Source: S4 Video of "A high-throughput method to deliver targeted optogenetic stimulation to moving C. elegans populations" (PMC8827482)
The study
The authors built an instrument that tracks many worms crawling on an agar plate and projects light onto chosen body regions of each one in real time, to test how worms respond to stimulation of touch neurons.

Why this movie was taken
It shows example responses to head illumination. Day 2 adults (strain AML470) express the red-light-gated channel Chrimson in the six gentle touch neurons. A 0.5-mm spot of red light (80 uW/mm2) is centred on the tip of the head for 1 s. Twenty randomly selected stimulation events are shown in numbered panels; the yellow square marks one used as a single-trace example in a figure. Grey is the infrared image of the worm, the green line its tracked centerline, the green dot its head; red circles show illumination. Each panel is centred on its worm, so a worm may be moving without leaving the panel. The clock runs from -8.000 to 8.033, apparently seconds from stimulus onset, 30 frames per second. No scale bar is identified; the small coloured bars near panels 6 and 2 are unexplained.

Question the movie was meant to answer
Does illuminating the head change how the worms move, and if so how, when and in how many of them?

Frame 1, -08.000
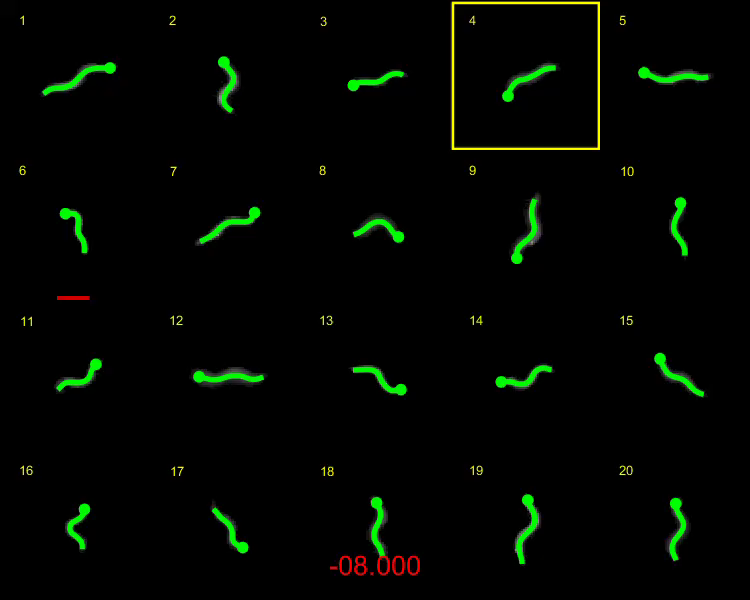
Each panel holds an adult *C. elegans*, which crawls by passing dorsoventral bends along its body wall muscle: head-to-tail waves drive it forward, tail-to-head waves drive it backward. Six gentle touch neurons (two ALMs, AVM, PVM and two PLMs) can redirect this motor pattern. In other work, ALM and AVM, whose processes run into the head, promote reversal mainly through the backward command interneurons AVD and AVA, while the PLMs in the tail promote forward acceleration through PVC and AVB.

Touch normally opens MEC-4 channels in these neurons. Here Chrimson should depolarize them directly, without mechanical force. All six carry it, so the position of the light decides which are activated. A spot reaching about 0.25 mm back from the nose should strike mainly ALM and AVM processes and spare the PLMs, so the prediction is a switch from forward crawling to reversal.

At 8 s before onset no worm is illuminated, making this the baseline. Most animals hold shallow S-shaped postures typical of crawling; worm 8 forms a single arch, and worms 6 and 7 bend sharply at the head, probably part of ordinary steering. None is coiled. Heads point in different directions, so there is no shared heading. One posture cannot reveal crawling direction or speed; the travel of the bends in later frames must show that.

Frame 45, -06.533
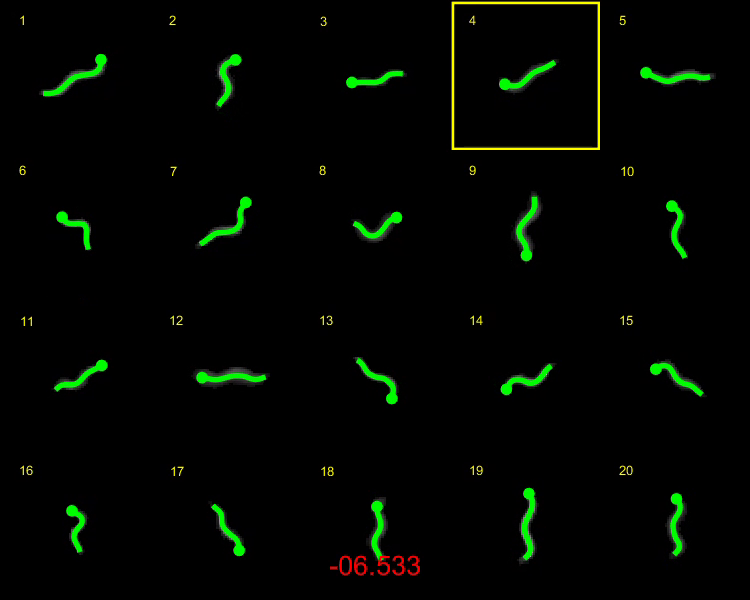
Before any light arrives, most worms are crawling forward, which the previous single frame could not establish. Worm 8 shows it best: its mid-body arch slides toward the tail while an opposite bend forms behind the head and takes its place, about half an undulation cycle in 1.5 s. Worms 2, 4, 13, 14 and 16 likewise start bends at the head and pass them back. The sharp head bends of worms 6 and 7 also travel into the body, so they fed the forward wave.

In other work, this gait uses AVB and the B-type motor neurons: cholinergic drive contracts muscle on one side, GABAergic neurons relax the other, and stretch sensing helps pass each bend tailward.

Worms 3, 5, 12 and 18 barely change posture, so they are probably slow or pausing. The worms therefore enter stimulation from different motor states and undulation phases. I see no sustained reversal, so a later one would contrast with this baseline.

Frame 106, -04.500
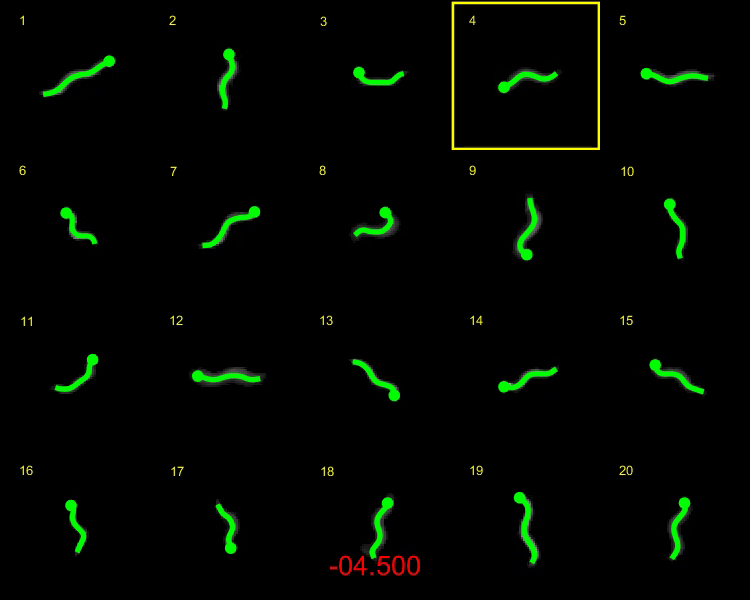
Still without light, most worms remain in forward crawling, but each runs its wave at its own pace. Worm 8 goes from a mid-body arch to the opposite arch in about 0.7 s, then slows as its head curls back sharply. Worm 4 needs about 1.4 s for a comparable half cycle, whereas worms 19 and 20 each run about one whole cycle in the 2 s. Worms 6, 9 and 17 also pass bends tailward. Worm 8's deep bend, with no reversal before it, is probably a spontaneous steering turn: head muscles contract strongly on one side, likely through head motor neurons such as SMD and RIV.

The head can also act apart from the body. Worm 3 slowly lifts its head while its posterior barely changes, whereas worms 5 and 12 stay nearly static, perhaps dwelling. Worm 18, called slow or pausing earlier, is in fact passing its bends slowly tailward.

I see no sustained tail-to-head wave, so a head bend or slowing alone would not show a touch response; a reversal soon after onset would be stronger evidence.

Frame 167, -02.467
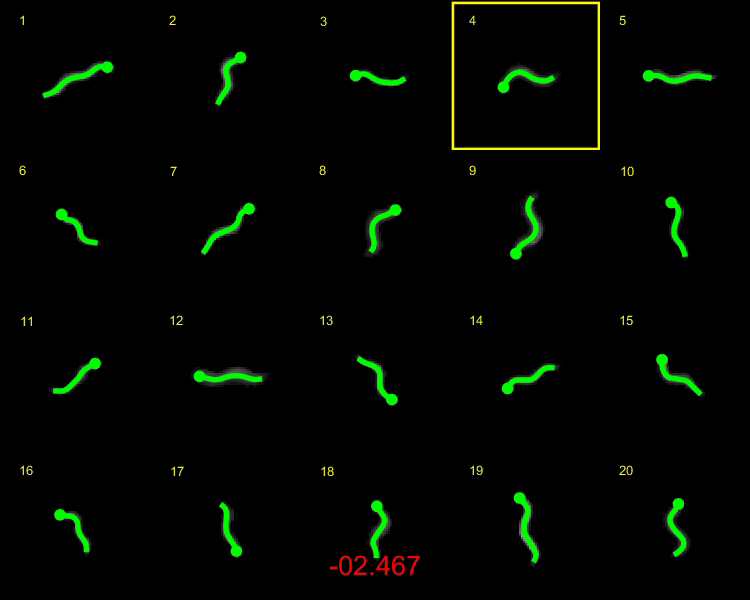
Worm 8 has completed a change of heading without reversing, which supports the earlier reading of its deep head bend as steering. That bend moves through the mid-body to the tail while an opposite bend forms behind the head, and the whole axis swings to the new direction. The body follows where the head pointed, so head motor neurons probably set the turn and the forward circuit passed it back. Worm 16 may be beginning something similar, with its head now sharply angled and that bend entering the body.

Worm 4 runs about 0.9 cycle in 2 s, roughly a quarter faster than before, while worm 8 drops from about 0.8 to 0.6 cycle as it turns. Pace therefore drifts within an animal without light, perhaps through shifting AVB drive. Worms 9, 13 and 20 also pass bends tailward. Worm 3's head bend now enters its body, indicating a slow forward wave, while worms 5 and 12 remain nearly still.

I still see no sustained reversal. Speed-ups and turns of this size after onset could therefore be spontaneous.

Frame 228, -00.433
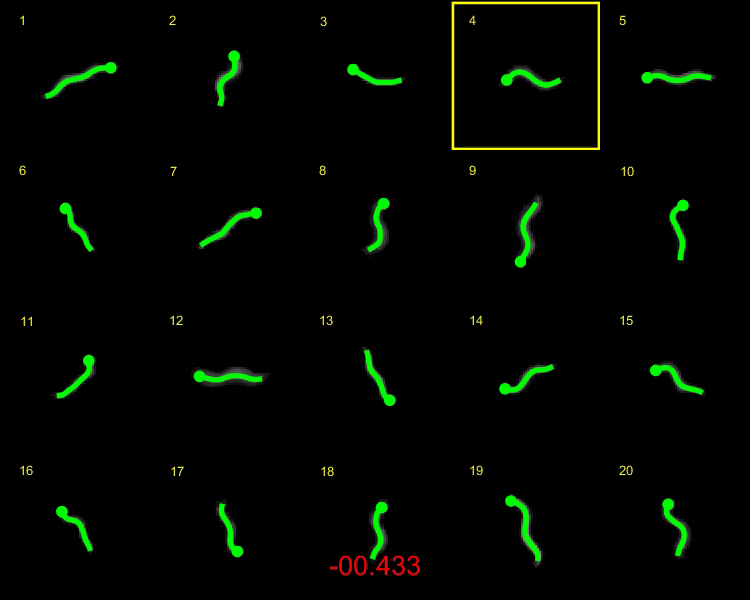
The worms reach the last half second before stimulation still in forward crawling, with no red spots and no sustained reversal. Worms 4 and 8 each complete roughly one undulation cycle in 2 s: a bend travels from neck to tail, the opposite bend follows, and a bend on the original side forms again behind the head. Worms 2, 10 and 15 advance about half a cycle, while worms 3, 5 and 12 scarcely move. Worm 16's angled head only relaxed gradually without swinging the body axis, so the turn I suggested did not develop.

Worm 7 is an exception at the very end: from about -0.6 s its bends slip slightly toward the head as the head swings over. This is under a tenth of a body length, and could be a brief spontaneous backward twitch or only a head swing.

In other work, AVA-to-A-type gap junctions hold those motor neurons quiet at rest and reduce spontaneous reversals (PMC5780044). That balance probably holds in the others. Infrared light should not open Chrimson, and the uninterrupted crawling fits this. Touch neuron input will therefore meet worms in different phases, and some nearly at rest.

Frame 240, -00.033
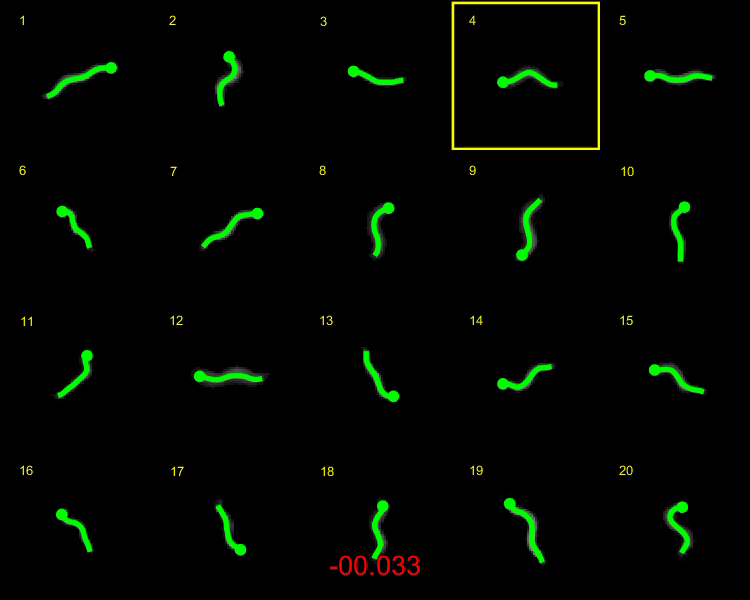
The forward circuit is still driving most worms in the last frame before onset, with no worm illuminated, so this is the motor state the touch neurons will interrupt. Worm 4 carries its arch from just behind the neck to mid-body in 0.4 s, and worms 8, 14, 19 and 20 also pass bends tailward. Worms 2, 13, 17 and 20 swing their heads; worm 20's hooks sharply as its next bend starts, possibly with some steering. Worm 7's small headward slip has stopped and it now holds still. Worms 1, 3, 5, 12 and 16 barely change, though 0.4 s is too short to separate slow crawling from a pause.

In other work, anterior touch both excites the backward circuit and inhibits forward interneurons, while tyramine from RIM suppresses head movements during reversal (PMC3614513). A real response should therefore stop these tailward waves and head swings, then send bends toward the head for longer than worm 7's twitch. None of that has begun.

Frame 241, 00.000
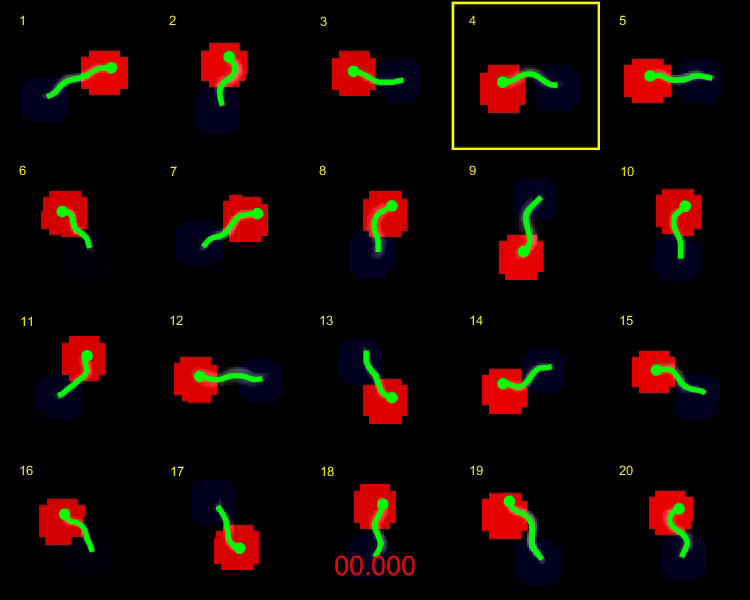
Red light now reaches the head of all 20 worms, so Chrimson in the ALM and AVM processes there should be opening and passing cation current that depolarizes them. No motor response is visible yet: tailward bends and head angles differ little from 33 ms earlier. That fits a delay while the signal passes through command interneurons and motor neurons to muscle, which still has to remodel an ongoing bend.

Posture, body size and spot placement affect the dose. In extended worms such as 1, 5 and 12 the spot covers roughly the front 30-45% of the body, but in worms 2 and 8, whose anterior is curved, it takes in about 70%, probably exposing more ALM process. Worm 19's head lies nearer the spot's edge but remains lit.

The tail tip lies outside the bright spot in every worm, so the PLMs should be largely spared. The faint patch over each tail resembles the zero-intensity targets in the study's no-light movie, so the tail was probably targeted without light.

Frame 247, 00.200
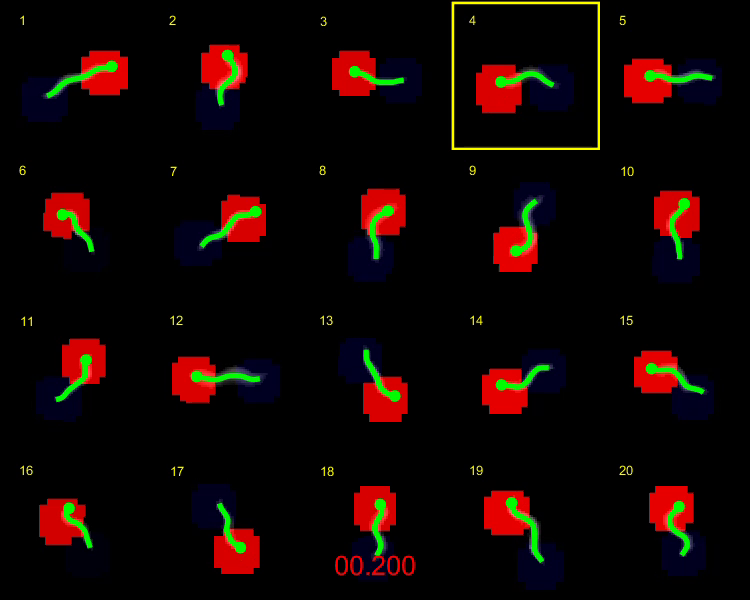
The worms have been illuminated for 0.2 s, but the forward circuit still controls the muscle, and I see no clear reversal. Worm 4's arch edges further toward its tail, the same direction as before onset, and worm 9 deepens the bend behind its head while its tail bend moves back. Worms 9, 13 and 16 also swing their heads, so the suppression of head swings expected with tyramine release is not evident. Worms 3, 5 and 12 hold nearly the same shape, too little change to tell a stop from their earlier slowness.

Chrimson opens within milliseconds, so ALM and AVM are probably already depolarized. The remaining delay probably lies downstream: AVA must build up enough activity to override AVB, and muscle must then relax one bend and contract another. Alternatively, these worms may not respond. Worm 16's head swings toward the spot's edge, so its exposure shifts slightly.

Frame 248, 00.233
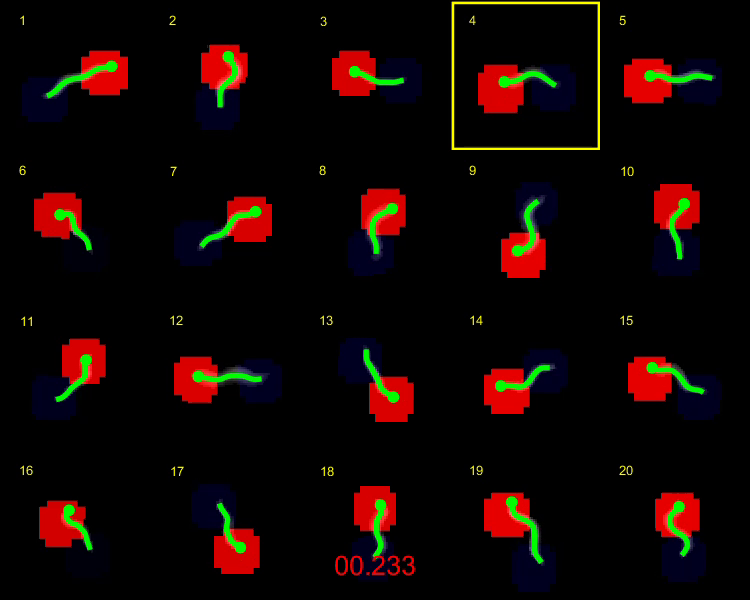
The worms show no resolvable motor response in this 33 ms step, so I cannot yet separate a circuit still accumulating drive from one that will not respond. Body bends keep their positions along worms 4, 14 and 20, and worm 9 keeps its deep anterior bend. Whole-body offsets, as in worms 4 and 6, reflect panel recentring, not crawling.

At worm 4's earlier pace of about 2 s per cycle, this step is under 2% of a cycle, too little to show whether its wave has stopped or turned around.

All 20 heads remain lit, including worm 16's near the spot's edge, and the spots shift only slightly, so Chrimson drive to ALM and AVM probably continues. Many *C. elegans* neurons signal with graded potentials, so AVA may be summing this sustained input while muscle still holds the bends set by the forward circuit.

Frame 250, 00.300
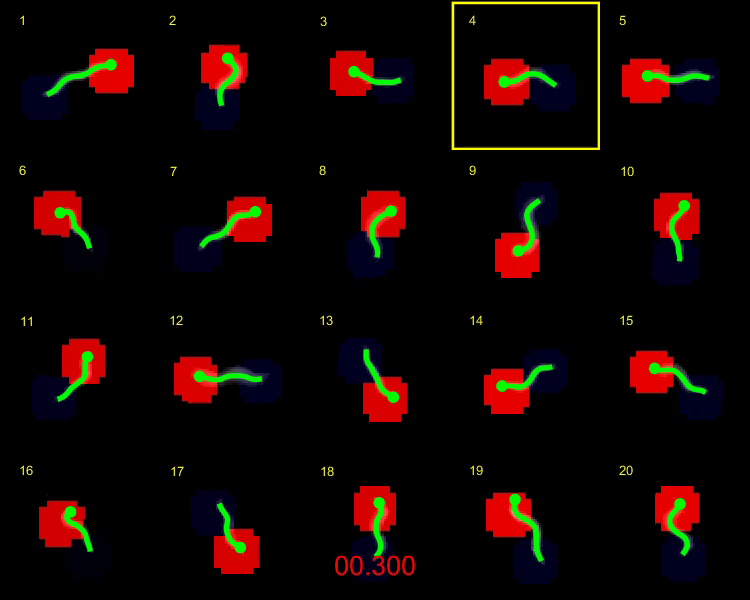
The worms have had 0.3 s of light, and the first hint of a switch to backward crawling appears in worms 1 and 2: since about 0.2 s their bends have stopped moving tailward and slipped a few percent of a body length toward the head. That is near the limit of what the centerline resolves, so it needs to continue to count. Worms 4, 9 and 10 keep their bends at essentially the same places along the body, and the small head shifts in worms 11 and 19 are too slight to call a stop or a reversal. At worm 4's earlier pace this 67 ms is only about 3% of a cycle, so a wave already braking could look the same.

The spot settles more centrally on worm 4's head. All anterior touch neurons therefore stay lit, while the tails remain outside, so the PLMs should still add little opposing forward drive. If worms 1 and 2 are truly turning round, their AVA and A-type motor neurons gained control of muscle within about 0.2-0.3 s; in the others the delay probably lies downstream of Chrimson opening.

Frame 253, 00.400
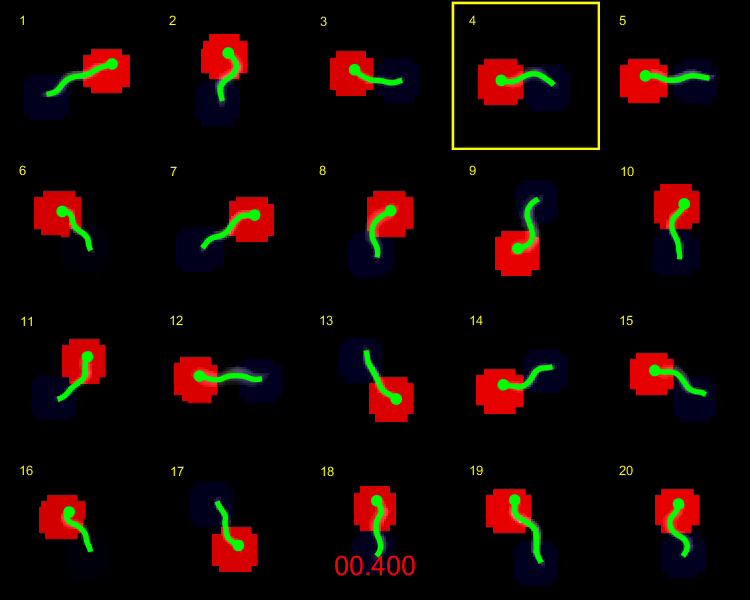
By 0.4 s, the light is changing how several worms move, and not all in the same way. In worms 1, 2 and 6 the bends are sliding toward the head, so the backward circuit has probably taken hold there; worm 6's sharp head bend begins to open, as expected if reversal draws the head back into line, although a head swing would look the same. Worm 7's bends start to slip headward too, and the tail of nearly straight worm 3 begins to curve.

Worms 4 and 8, fast forward crawlers before, are braking: their arches now hardly advance, although worm 4's earlier pace predicts about 5% of a cycle in this 0.1 s. Worms 13 and 14 hold their bends in place. Worm 9 still edges forward, and worm 20 keeps passing bends tailward.

With all 20 heads still lit, ALM and AVM probably excite the backward circuit and restrain AVB. Near-balanced forward and backward drive could produce the pauses, with reversal following only where AVA wins, but worms 5 and 12 were nearly still before the light and say little yet.

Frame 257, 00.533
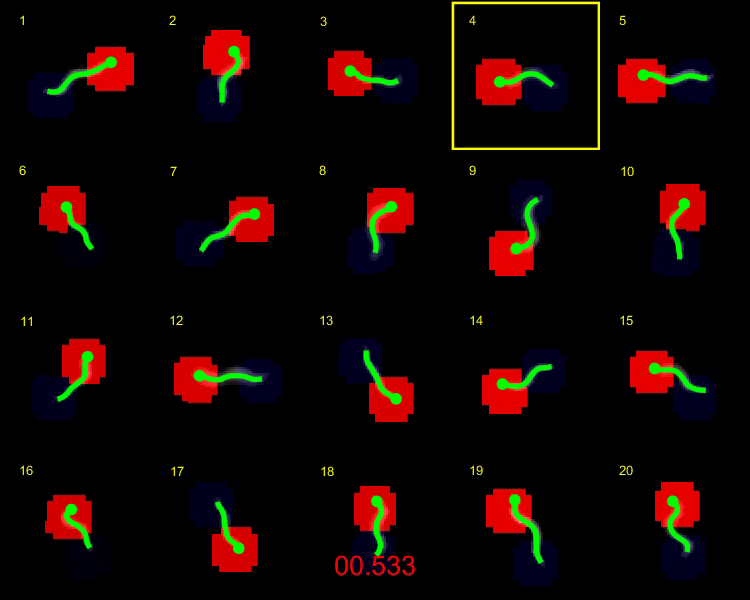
The backward circuit is now driving several worms. In worms 1, 2 and 6 the bends move toward the head by 5-10% of a body length in 0.13 s, and worms 1 and 2 reshape their tails as new bends start there, as expected if A-type motor neurons launch waves from the tail. Worm 7's bends shift headward more slowly. Worm 8 has turned around: its arch moves toward the head while its tail starts to curve the opposite way.

Worm 6's sharp head bend keeps opening until its anterior is nearly straight; since its body bends are moving headward, this fits a reversal better than an ordinary head swing. Worm 2 still moves its head and worm 16 keeps its neck sharply hooked, so head movement is not suppressed in all.

Worm 4's arch stands still, at the turning point between forward and backward. Worms 9, 12, 13 and 14 hold their bends in place, while worm 20 continues forward under the same light. The varied timing probably reflects differences in undulation phase and AVA drive when the light arrived.

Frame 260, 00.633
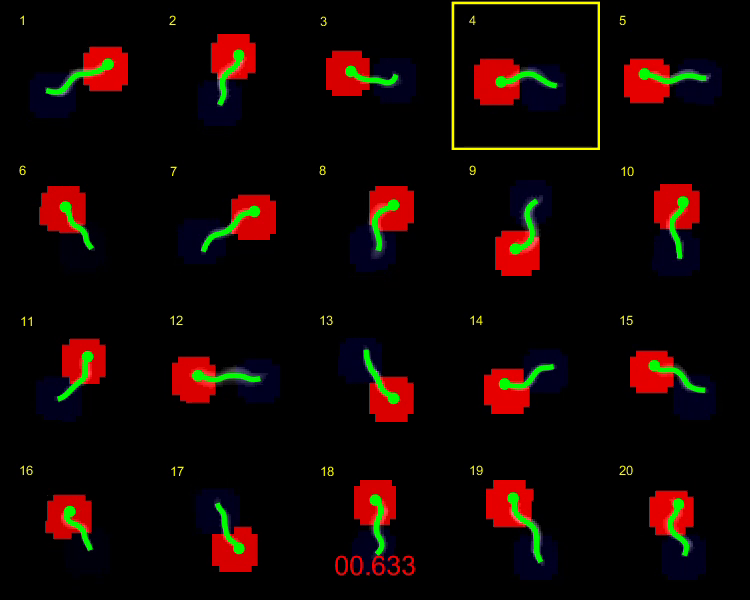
The backward circuit gains control in more worms. In worm 4 the arch that had stalled now moves toward its head while its tail end flattens, so its braking has turned into reversal. Worms 1 and 2 carry their bends a further 7-8% of a body length headward, worm 8 continues headward, and worm 7's tail bends more. Worm 3, nearly still before, progressively curls its tail while its front half holds its shape. This fits A-type motor neurons launching a bend from the tail, and suggests that a slow worm can respond too. Nearly static worm 5 may also be slipping headward.

Worm 2's head bend opens steadily, perhaps helped by tyramine from RIM. Worm 20's hooked head straightens too, but I see no headward travel of its body bends, so that is more likely an ordinary swing; worm 16's neck stays hooked.

Worms 9, 10, 11, 12, 14 and 17 mostly hold posture. For worms 9, 10, 14 and 17, which were crawling forward, holding is itself a change, probably because AVB drive has fallen before AVA is strong enough to reverse them. All heads remain lit, so ALM and AVM drive probably continues.

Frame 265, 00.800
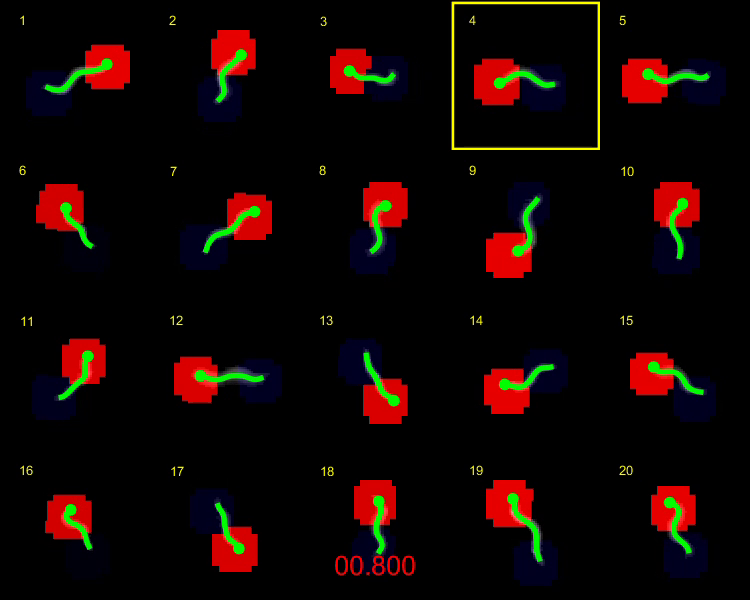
About half the worms are now crawling backward, with the backward circuit driving bends from tail to head. Worm 4's arch moves a tenth of a body length further toward its head in 0.17 s while its tail turns into the opposite bend. Worm 8 does this more strongly: its anterior arch moves up the neck and its tail curls into a new opposite bend. Worms 1, 2, 6 and 7 keep shifting headward, and nearly static worm 5 has clearly joined them. Worm 9 has just turned around after standing still, and worm 10 is starting to. A-type motor neurons are probably launching these bends under AVA drive. Onset ranges from about 0.2 s in worms 1, 2 and 6 to 0.6-0.7 s in worms 9 and 10.

Worm 20 differs. Its head swings over to the other side and its body bends move tailward by a tenth of its length, so it is still crawling forward, and its earlier straightening was an ordinary head swing. Worm 16 keeps its hooked neck. Worms 13, 14, 17, 18 and 19, which had been crawling forward, have nearly stopped without reversing. With all heads still lit, these differences probably arise downstream of Chrimson or from its expression level.

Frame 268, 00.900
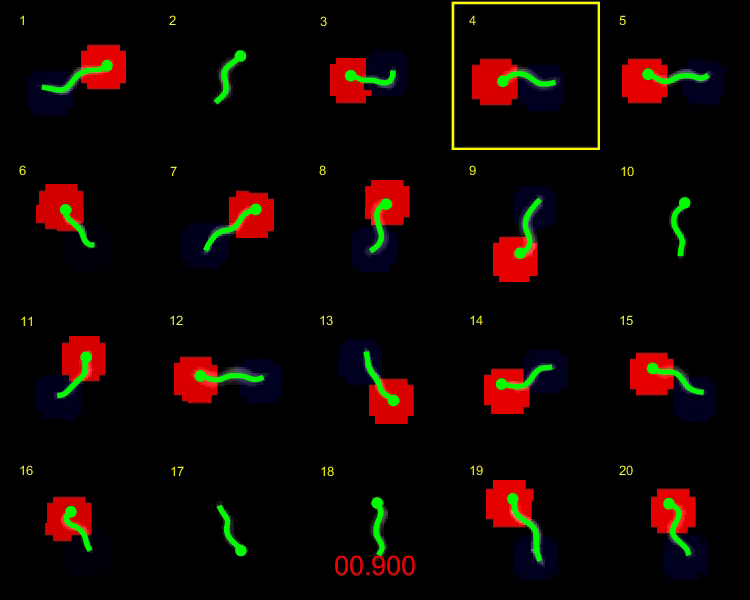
The backward circuit keeps driving the reversing worms. Worm 3 gives the clearest shape change: its tail curls up more sharply while its front half stays shallow, consistent with A-type motor neurons building a bend at the tail. Worm 4's arch moves about another tenth of a body length headward, worms 2, 8 and 9 shift headward by about 4-7%, and worm 6's tail hooks as its reversal launches a new bend. Worm 10's bends also slip toward the head, so it is a late responder; worm 11 may show a very small slip as well. Worm 17 only reshapes its posterior bend, without headward travel. Worms 12, 13 and 19 barely change, and worm 16's neck remains hooked.

Light has now ended for worms 2, 10, 17 and 18, while the other heads remain lit. Their Chrimson channels should start closing, probably over tens of milliseconds. Worm 2 shows no immediate return to forward crawling, but its next movements must reveal whether AVA activity outlasts touch neuron input.

